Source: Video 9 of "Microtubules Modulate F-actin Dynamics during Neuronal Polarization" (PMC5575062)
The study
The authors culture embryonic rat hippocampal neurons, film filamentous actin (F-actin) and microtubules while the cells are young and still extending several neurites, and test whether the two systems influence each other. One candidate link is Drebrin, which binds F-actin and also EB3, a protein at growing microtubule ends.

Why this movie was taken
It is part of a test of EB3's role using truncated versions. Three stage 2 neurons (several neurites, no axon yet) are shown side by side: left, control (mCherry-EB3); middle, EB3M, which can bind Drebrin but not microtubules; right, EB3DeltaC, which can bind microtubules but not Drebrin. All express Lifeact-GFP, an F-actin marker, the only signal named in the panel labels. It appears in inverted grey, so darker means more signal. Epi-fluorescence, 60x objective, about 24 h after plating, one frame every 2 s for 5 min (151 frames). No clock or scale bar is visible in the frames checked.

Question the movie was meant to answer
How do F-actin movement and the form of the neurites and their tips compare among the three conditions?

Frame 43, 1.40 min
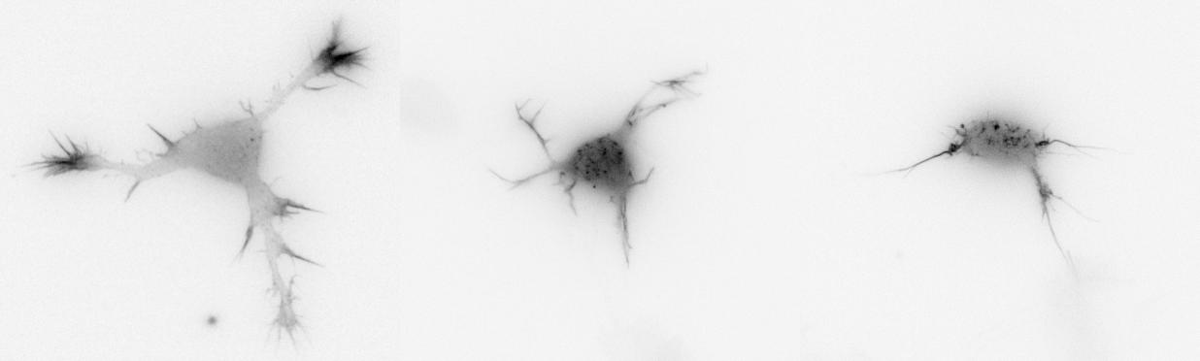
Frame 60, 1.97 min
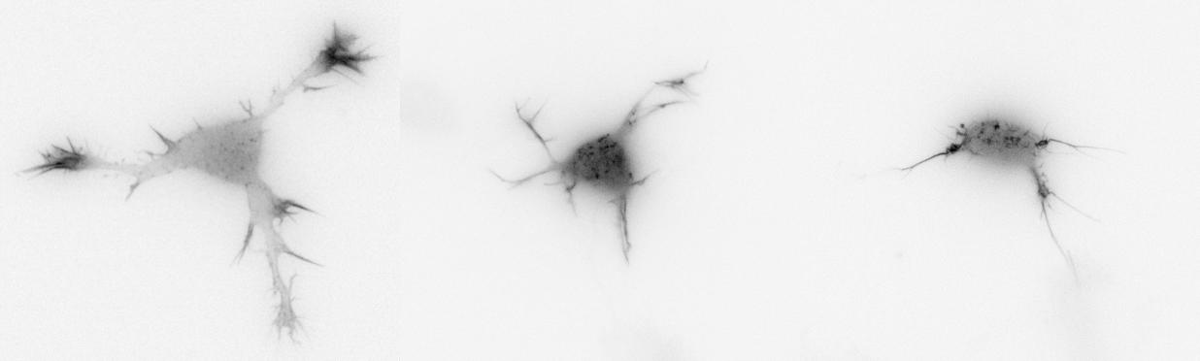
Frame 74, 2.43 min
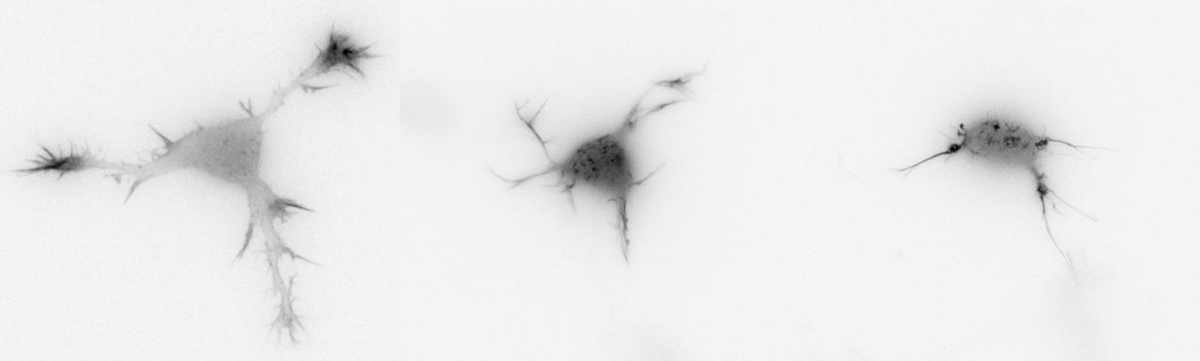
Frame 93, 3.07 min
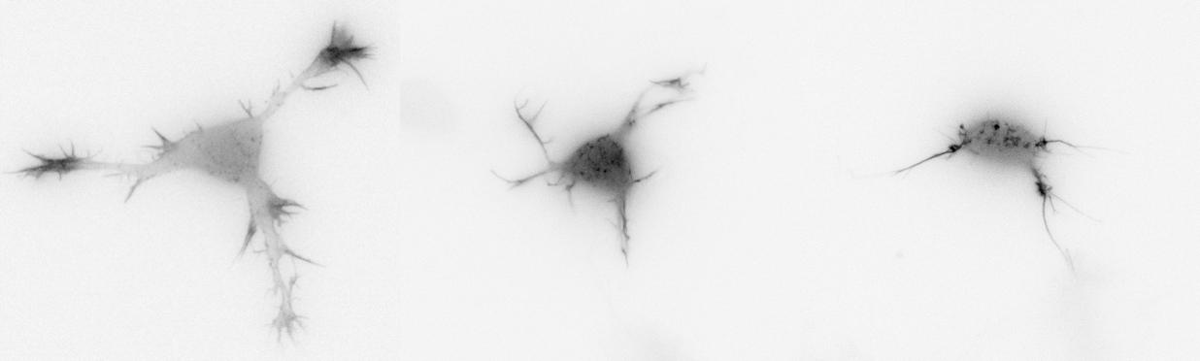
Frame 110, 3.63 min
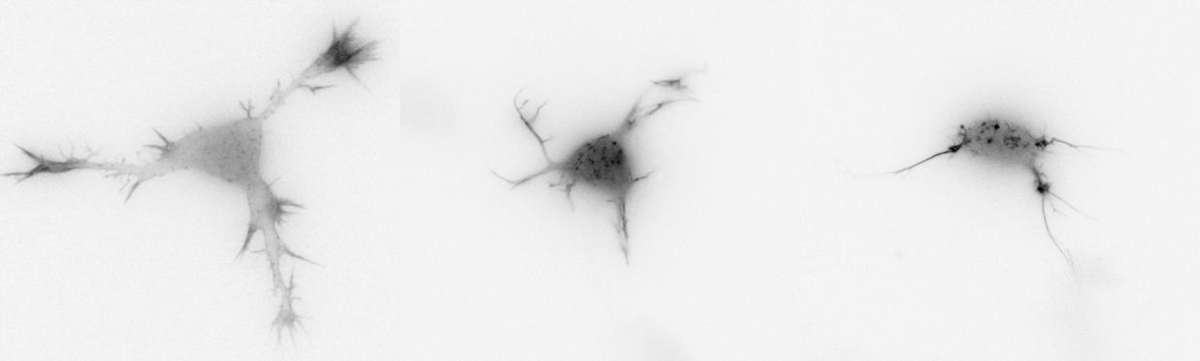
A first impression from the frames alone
The advancing cone may compact and elongate in repeated cycles of about 1.5 min. Seen: the Lifeact-rich core is short and star-like or rounded at about 1.1-1.3, 2.7-2.8 and 4.1-4.3 min. Between these it is drawn out along the neurite axis, at about 2.0-2.4 and 3.4-3.7 min, and it begins to draw out again by 4.9-5.0 min. The core seems to pause or slip slightly back at about 2.7 min before its next forward step. Inference: the remodelling could be a pulsatile cycle, with myosin-driven gathering alternating with forward bundle growth, rather than random rearrangement. The earlier notes describe single fans, forks and knots but no rhythm. Only about three compactions fit in the movie, so the timing may be chance.

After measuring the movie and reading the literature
Growth cone changes shape without a reliable rhythm
The tip of one nerve-cell branch does alternate between blunter and longer shapes as it creeps forward, but in this five-minute movie the changes are unevenly spaced, differ in kind each time, and give no convincing sign of a 1.5-minute rhythm.

What could not be tested comes first: the movie is five minutes long and carries no myosin signal, so neither a long-run period nor the proposed mechanism can be settled.

A growth cone pulls itself forward by continually building, merging and dismantling actin bundles. The first reader suspected that in the control neuron's side neurite this happens as a beat: gather, draw out, gather again, every 1.5 minutes.

The shape changes are partly there. I outlined the bright actin core in every frame by five rules. It starts compact, lengthens as the cone advances, becomes briefly blunter at about 2.75 min (5 of 5 rules), is most drawn out at about 3.4-3.7 min, shortens by 4-4.6 min and lengthens again at the end. The advance stalls at 2.7 min; a clear backward slip there appears with only one rule. Drift and repeated frames do not explain this.

The rhythm is not convincing. The compact state named at 1.1-1.3 min is a shallow dip on a plateau, and the core at 2.7 min is hardly shorter than at 2.0-2.4. Peaks of elongation are 0.9 and at least 1.6 min apart, minima 1.4 and 1.85 min. The autocorrelation has no peak at 1.5 min. Against simulated random drift, 9 of 10 tests at that period are unremarkable. The same test recovers a strong artificial rhythm every time but misses a small one in 2 of 5 trials.

More telling, 3 of 3 elongations are different events. The first is narrowing during advance. The second is two filopodial bundles lighting up ahead of the core. The third is the rear edge extending backwards while the front stands still. One contraction cycle should repeat one movement; that step is inference.

Some results point the other way. The reader's chosen moments fit the trace better than nearly all shifted ones, though they were picked by eye. Across 10 control cones in 5 cells, pooled tests at 1.5 min are nominally significant with one random model (p 0.025-0.045) but not with two others. A pooled excess near 1.0-1.2 min is stronger, but was noticed afterwards, is individually significant in 3 of 10 cones and absent from the side cone.

The paper passages I read use this cell to measure retrograde actin flow, along a line through the other cone. Published neighbours are sensory-cone lamellipodia cycling at about 86 s, growth-cone shape oscillating over 30 min, and axon tension fluctuating randomly with a 95 s decay, the closest to what I favour. I score this low.

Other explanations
1. Myosin-driven pulsatile cycle of about 1.5 min (about 8%). For: blunting with stalled advance at 2.75 min; nominal pooled AR(1) p 0.025-0.045; DRG lamellipodia cycle at 86.5 s. Against: unequal intervals, unlike motions, side-cone p mostly >0.05, pooled p 0.19-0.32 with walk nulls. Myosin untested.
2. A weak shared timescale of about 1.0-1.2 min in control cones (about 10%; may coexist with irregular remodelling). For: pooled Fisher p 0.002 at 1.1 min, persistent-walk null; up to 0.006 for aspect ratio and 0.003-0.04 for length with simpler nulls. Against: band chosen after looking; 3 of 10 cones below 0.05 (V2 big 0.001, upright 0.023, V5 Ltop 0.044); 0.8 min also pools to 0.0085; cones of one cell are not independent; the side cone has p 0.8.
3. Focus or display artefact (<5% as main cause). Against: no drift, little correlation with the neighbouring cone's sharpness, change visible by eye. For: the -0.45 body-sharpness correlation is unexplained.
4. Threshold effect: partly true. ROI signal falls about 26% from 1.2 to 5 min (179k to 134k) while the soma does not dim, so relative thresholds add shaft late. Fixed-area rules still show the aspect-ratio changes.

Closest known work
Nearest: PMC4624864 (passages opened). Axon tension in DRG neurons fluctuates stochastically with 95 s decay, attributed to adhesion turnover. Same: minute-scale random fluctuation in growth cones. Differs: force, not actin-core shape; DRG. What is left as new here is only one more descriptive example in a hippocampal cone.
PMC4713067 (passages opened): DRG lamellipodia cycle at 86.5 +/- 3.2 s. Same timescale as claimed; measures the lamellipodial edge, not core shape.
PMC4353455 (passages opened): growth-cone shape modes oscillate with mean period 30 min. Same idea, some 20 times slower.
PMC12457675 (passages opened): growth cone alternating retraction and extension over 10 min, called pulsatile; no period in the passages read.
PMC5741660 (passages opened): actin waves pull growth cones back, abolished by myosin II inhibition; needs a wave arriving from the neurite.
PMC13538037 (passages opened): oscillatory neurite growth from somatic actin waves; whole-neurite scale.
PMC3705140 (passages opened): contraction of collapsing growth cones with bulb formation; no regular cycle in the passages read.

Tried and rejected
Five segmentation rules, quadratic detrending, sine-fit periodogram, autocorrelation, AR(1), random-walk and persistent-walk surrogates, injected-sine control, circular-shift test of the reader's windows, drift, duplicate and sharpness checks, correlation with the upright cone (-0.31 length, -0.11 aspect ratio), and the same analysis on 13 other tips. Results against 'no rhythm' but not adopted: pooled AR(1) p 0.025-0.045 at 1.5 min (vanishes with walk nulls); pooled excess at 0.8-1.2 min; single-cone best-period p 0.03 at 1.9 min (V5 Rtop) and 0.01 at 1.2 min (V2 big); very slow fits in Video 10 (2.15-2.5 min, near the search limit), treated as drift. No correction for multiple tests was applied. Myosin and longer records cannot be tested here.

